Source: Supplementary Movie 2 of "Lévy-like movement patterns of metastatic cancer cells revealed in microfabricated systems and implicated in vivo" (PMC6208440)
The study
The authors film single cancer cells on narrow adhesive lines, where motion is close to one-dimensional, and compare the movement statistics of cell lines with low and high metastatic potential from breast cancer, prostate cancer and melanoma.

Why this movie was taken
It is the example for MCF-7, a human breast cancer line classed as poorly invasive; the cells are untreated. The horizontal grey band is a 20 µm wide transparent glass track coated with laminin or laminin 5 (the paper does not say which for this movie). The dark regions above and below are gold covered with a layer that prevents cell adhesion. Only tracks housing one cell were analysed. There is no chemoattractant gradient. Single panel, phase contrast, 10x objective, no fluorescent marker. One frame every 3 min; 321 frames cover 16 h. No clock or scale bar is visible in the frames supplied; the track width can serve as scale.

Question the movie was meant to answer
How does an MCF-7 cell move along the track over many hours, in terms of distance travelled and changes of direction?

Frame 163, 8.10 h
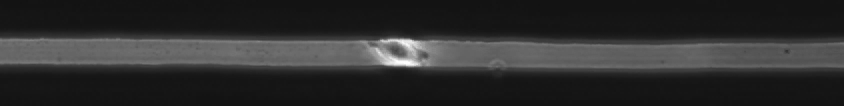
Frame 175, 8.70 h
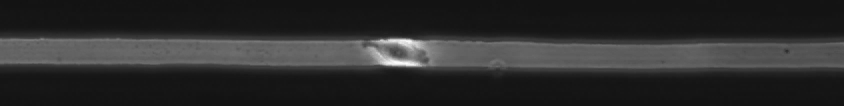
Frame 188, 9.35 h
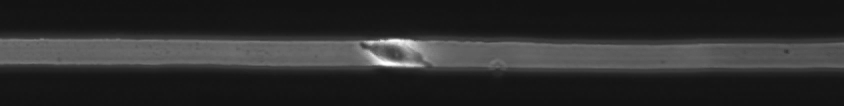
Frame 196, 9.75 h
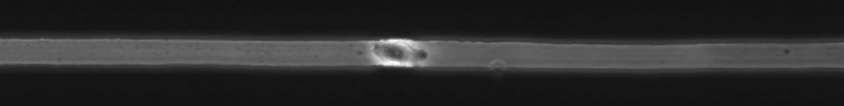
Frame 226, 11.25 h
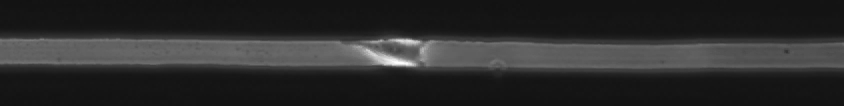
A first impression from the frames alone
Compact stalled cell turns into a long two-ended spindle without breaking symmetry, and the lengthening starts before the 9.75 h collapse. Frames: the cell is about 40 µm long early on, already about 45-50 µm with drawn-out tips at 8.1-9.6 h, drops back at the collapse, is near 70 µm by 10.95 h and near 100 µm by 12.5 h, while the midpoint hardly moves. The summary dated the doubling to after the collapse; the sheets suggest the collapse interrupts a trend already under way. Known: spreading after attachment usually takes minutes to a few hours, so a switch after more than 8 h on the track is late. Inference: a slow internal change (adhesion maturation, lower cortical tension, cell-cycle stage, secreted matrix) moves the cell into another spread state, and growth goes to both ends instead of choosing one. Poor invasion would then come from failure to break symmetry, not from failure to protrude.

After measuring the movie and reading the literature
Stalled cancer cell doubles its length late
In the one MCF-7 movie available, a poorly invasive breast cancer cell that had hardly moved on a narrow track for ten hours doubled its length within about three hours, first mainly at one end and then at the other, and kept that length until filming ended about three hours later.

What is missing comes first. This rests on one MCF-7 cell; the paper supplies no second MCF-7 movie, and no reporter of adhesion, tension, matrix or cell cycle exists here. The shape change is seen; its cause is untested.

For most of its time on the track the cell is a compact, bright body spanning the track width, with restless small protrusions at each end. The first reader said that it later becomes a long spindle, that lengthening begins before the 9.75 h collapse, and that growth goes to both ends without symmetry breaking. The first two hold; the third needs correcting.

After registration I measured both tips in every frame with three criteria. Length is about 47 µm in the first 3 h and 52 µm at 6-8 h, a creep of about 0.7 µm/h, 6.6 to 9 times the scatter expected. Near 8.05 h it rises to 62 µm. At 9.75 h the left arm retracts, leaving a small dark spot, and length returns to about 53 µm. It then reaches 74 µm at 11 h and holds about 97 µm from 13 h. Both creep and step are present: a hinge near 5-6.6 h beats a step alone, and line plus step fits best.

The creep over 0-8 h is on the left only. The 8-9.65 h extension is mainly left, with at most 2.4 µm on the right. After the collapse the left tip extends at 10.5-11.7 h, and the right follows from 11.5 to 13 h. The tip midpoint moves up to 10 µm left and mostly returns. So one-sided extension came first and the second end offset it, in this cell.

Among four other movies, one shows late lengthening after a compact phase (B16-F0), but it fluctuates, and the cell had been long earlier. None shows a held plateau (0 of 4). PC-3 cycles throughout, MDA-MB-231 travels and the CK666 cell shortens.

The paper's opened figures plot positions only, flat for MCF-7; it gives laminin and filming from 1-2 h after plating. Supp. Figs 2-16 were not viewed as images.

Transitions between spread and moving states on lanes are known, as are long, non-travelling cells and a set length on lines. I read this as a late switch into a known spread state (about 60%), with slow completion of spreading as main rival (about 28%). The link to poor invasion is untested. A useful test is whether, across the paper's 15 MCF-7 cells, a second-end extension regularly follows and offsets the first.

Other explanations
(a) Delayed completion of spreading, filming having begun 1-2 h after plating with a medium change; about 28%. For: compact bright cell at the start and slow lengthening during 0-8 h. Against: already across the track width; most growth comes at 10.3-13 h. The B16-F0 cell was long, compacted and lengthened again, but that is another line and does not exclude this rival in MCF-7. (b) Cell-cycle progress or post-mitotic respreading; about 5%. No rounding or division in the frames sampled; stage within interphase cannot be seen. (c) Medium, evaporation or light stress; about 5%. Not testable. (d) Drift, focus or measurement artefact; about 2%. Drift was corrected, three criteria agree and the tips are visible by eye.

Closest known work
Nearest: PMC11062138 (opened in passages), review of 1D lanes: spread steady, spread oscillatory and moving states with spontaneous transitions; long cells tend to be slow. Same: a switch into a spread, steady, non-moving state. Left as new: an MCF-7 example on laminin, compact for about 10 h, with one failed extension and a left-then-right order. PMC2982804 (opened in passages): HeLa on lines reach a steady length in about 60 min; same: held length on a line; differs: from plating, not a late second rise. PMC9626447 (opened in passages): endothelial "undecided" cells, long with minimal net migration, and "tumbling-like" cells that round up for hours and respread; differs: cell type and resumed migration. PMC6941913 (Hennig 2020): not available, known only through the review. PMC4886529: abstract only, run and rest states.

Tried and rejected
Flat length until 9.75 h: rejected (slope 6.6-9 SD and a rise near 8.05-8.3 h under all criteria). Single step at 9.75 h: rejected. Constant linear lengthening: rejected by the jump at 10.5-12.5 h. Simultaneous two-ended main growth: rejected, right tip lags about 1 h. Strictly left-only growth before 9.75 h: not claimed, since threshold 7 gives the right tip +2.4 µm at 8.1-9.65 h. A stationary midpoint: rejected, up to -9.8 µm. Dark-pixel criterion drops the left tip after 11 h and threshold 7 has occasional dropouts, so late dark values were kept out of the change-point fits. Control-movie tip detection is noisier and was not checked by hand. Projected area not measured because the halo hides the outline. Searches for an MCF-7 precedent gave none, titles and abstracts only.

